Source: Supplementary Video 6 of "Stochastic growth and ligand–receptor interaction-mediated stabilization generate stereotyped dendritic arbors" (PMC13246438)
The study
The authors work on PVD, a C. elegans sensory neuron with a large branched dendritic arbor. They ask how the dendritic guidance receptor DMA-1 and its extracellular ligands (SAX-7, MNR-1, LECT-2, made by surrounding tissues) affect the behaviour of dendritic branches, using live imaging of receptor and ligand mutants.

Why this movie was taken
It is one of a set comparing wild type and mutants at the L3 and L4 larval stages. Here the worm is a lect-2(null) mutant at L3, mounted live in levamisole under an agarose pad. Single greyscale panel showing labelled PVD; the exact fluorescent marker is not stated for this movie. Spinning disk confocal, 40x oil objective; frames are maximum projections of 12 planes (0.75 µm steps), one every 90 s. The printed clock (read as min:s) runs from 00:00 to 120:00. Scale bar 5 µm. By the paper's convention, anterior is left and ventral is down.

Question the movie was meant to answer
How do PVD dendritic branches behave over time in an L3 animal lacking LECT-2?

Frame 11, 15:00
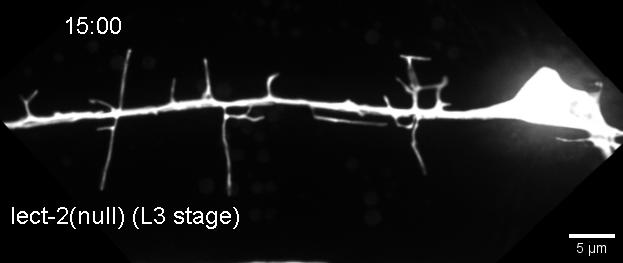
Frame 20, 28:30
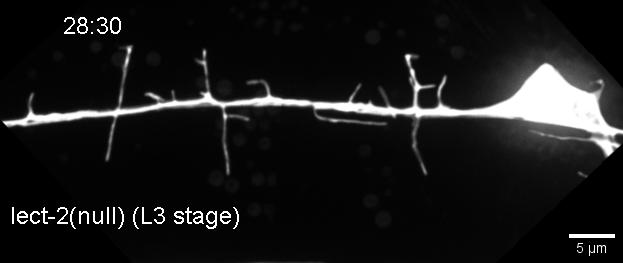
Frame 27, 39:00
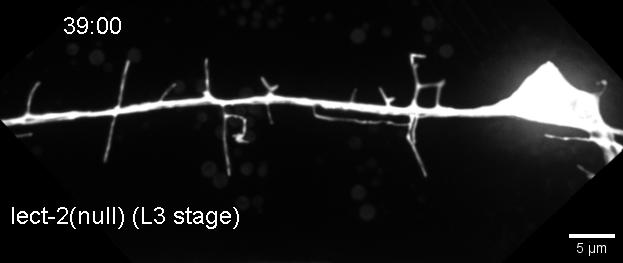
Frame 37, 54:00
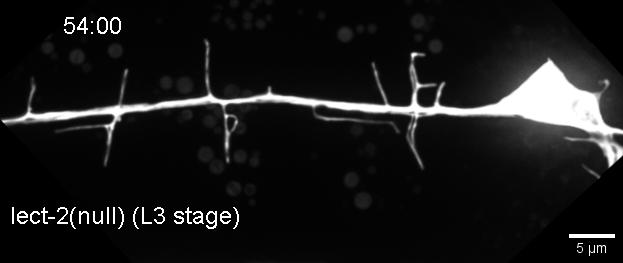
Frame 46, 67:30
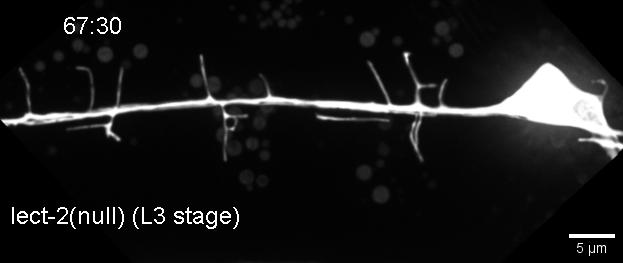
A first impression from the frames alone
A filament regrows along nearly the same path and to about the same end point an hour after retracting. Seen: the filament reaches about 6 µm by 27:00, shortens to a stub by about 61:30-81:00, then becomes about 8 µm between 82:30 and 84:00. Both times it leaves the same base, rises gently beside the soma's ventral edge and ends near the same place relative to the soma. The first extension took many minutes and the second at most one frame interval. Inference: the route may be marked by a track that does not need LECT-2, such as an epidermal groove, residual SAX-7 or a retraction fibre too thin to see. This goes beyond reusing an initiation site, because the trajectory is also reused. A faint surviving fibre that refilled would also explain the great speed of the second extension.

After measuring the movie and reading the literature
A nerve-cell filament regrows along its earlier route
A thin filament beside a worm nerve cell shrank to a stub and about an hour later shot out again along nearly the same line, possibly because filaments here tend to run along a shared lengthwise strip rather than because it remembered its earlier path.

The tests that would settle the cause (depth, fast imaging, tissue labels, more animals) cannot be run on this movie. What follows rests on one filament in one lect-2 mutant animal.

The filament springs from the base of the axon-like process and runs forward under the cell body. It does so twice. First it grows over about 7.5 minutes to 7.4 µm, stalls and withdraws to a stub. The stub persists, and between 82:30 and 84:00 becomes a 9.9 µm filament. There is no sign of a splice or focus jump, and a dorsal branch gained about 4 µm in the same interval.

The routes lie 0.18 µm apart on average. That is close, but two to three times the spread within an excursion. The claim of a common end point is half right: the second tip overshot by about 2.5 µm, then drew back and paused near the first stopping place.

A surviving fibre is unlikely. The route reads background between excursions, while later thinned segments are readily detected. A still thinner fibre, or movement in depth, cannot be excluded.

Is the route marked? Two measurements limit the idea. New filaments overlap old positions more than shifted controls in all six movies, wild type included, so route reuse is not a LECT-2 effect. And lengthwise filaments do favour a ventral strip 1.3-2.1 µm from the primary dendrite in lect-2 L3 (12/12 ventral tracks), sax-7 (21/26) and dma-1(null) (6/6), against 1/5 in wild type. But in dma-1(ΔLRR) there is no ventral preference (4 ventral, 6 dorsal), and in lect-2 L4 only 12 of 24 fall there. The limits were set after seeing the peak, and tracks are not independent. The distal part of our filament extrapolates into this strip in both excursions; its proximal part does not.

My reading, about 60% likely, is a surviving stub re-extending into a permissive strip, without memory of the earlier visit. Stub direction and cramped space alone remain a serious rival. The strip's identity and any guiding role are untested.

A special zone beside the primary dendrite is already known: SAX-7 lines the seam-cell junctions there and traps branches in kpc-1 mutants. Yet dendrites are reported to grow along those junctions only rarely unless seam cells supply LECT-2, which counts against that border as the strip. The source paper reports repeated growth and retraction but, in the text and figures I opened, not route reuse. This is a modest new example of known exploratory behaviour.

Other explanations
1. Narrow space or stub direction alone, no strip (about 23%). For: same stub, nearly straight path; proximal part outside the band. Against: bases differ by 0.3 µm yet distal parts converge. The saturated soma hides the true gap.
2. A remnant specific to the first excursion, such as adhesions or deposited material (about 8%). For: both excursions pause at about 7.2 µm, 1 post-hoc coincidence. Against: the second first ran 2.5 µm beyond it.
3. A surviving thin fibre that refilled (about 4%). For: 8.2 µm in one interval; thin beaded segments exist (frames 64-66). Against: no ridge in frames 44-56; the tip went beyond any earlier fibre; a dorsal branch also gained about 4 µm in the same interval. Not excluded below the detection limit.
4. The filament stayed long and swung out of the imaged depth (about 4%). For: only projections; sample shifted in frames 44-57. Against: gradual shortening both times.
5. Splice, skipped time or registration error (about 1%). Against: checks.
Residual SAX-7 as the track cannot be tested in this movie. The sax-7 movie still has 21/26 ventral tracks in the band, so SAX-7 is not needed for the band; its need for this event is untested.

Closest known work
Nearest opened: PMC5079751 (passages), lect-2 mutants and PVD guidance. SAX-7 is enriched at epidermal-seam cell junctions near the primary dendrite; dendrites rarely grow along them, and supplying LECT-2 from seam cells sends 36.1% of secondary dendrites along them. Same place and mutant; it scores where dendrites lie, and the passages read do not describe a filament retracting and re-extending.
PMC4811766 (passages): a SAX-7-rich 'trap zone' around the seam cells beside the primary dendrite holds branches in kpc-1 mutants. So a special strip near the primary dendrite is already known; that trap depends on receptor excess and SAX-7, whereas the band here appears in a sax-7 movie.
PMC13246438 (source): growth/retraction cycles, no route analysis.
PMC12680191 (passages): ligand-independent, stochastic outgrowth and dynamic tips.
PMC8290545 (passages): rapid filopodia-like growth with pauses in wild type.
PMC7837678: opening of abstract only, not opened.
Left as new: one filament re-extending on nearly its old route, and an unlabelled ventral band in single animals. Seven searches of titles and abstracts found no report of either; that is limited coverage.

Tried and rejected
- Tests the claim needs and that cannot be run here: depth-resolved traces, 5-10 s imaging, seam/epidermis or SAX-7 label, more animals.
- First tracer failed at the base and first registration hit its search limit; both replaced.
- Same end point: rejected for first arrival (2.5 µm overshoot).
- Identical path: rejected (between-excursion RMS exceeds within).
- Residual fibre: nothing above background, thin segments as positive control.
- Splice or focus jump: not seen.
- LECT-2-specific path reuse: rejected, wild type 0.26 v 0.11 is similar in excess to lect-2 0.41 v 0.22.
- Single-frame extension ranking: frame 57 tops this movie (9.7 µm by algorithm, next 4.2), but it missed an elbow branch seen by eye and picked up image shifts elsewhere, so rates were not compared between movies.
- Band as a universal mutant feature: not supported in ΔLRR, weak in lect-2 L4.
- Same event in wild type, sax-7, ΔLRR, dma-1(null): not seen.

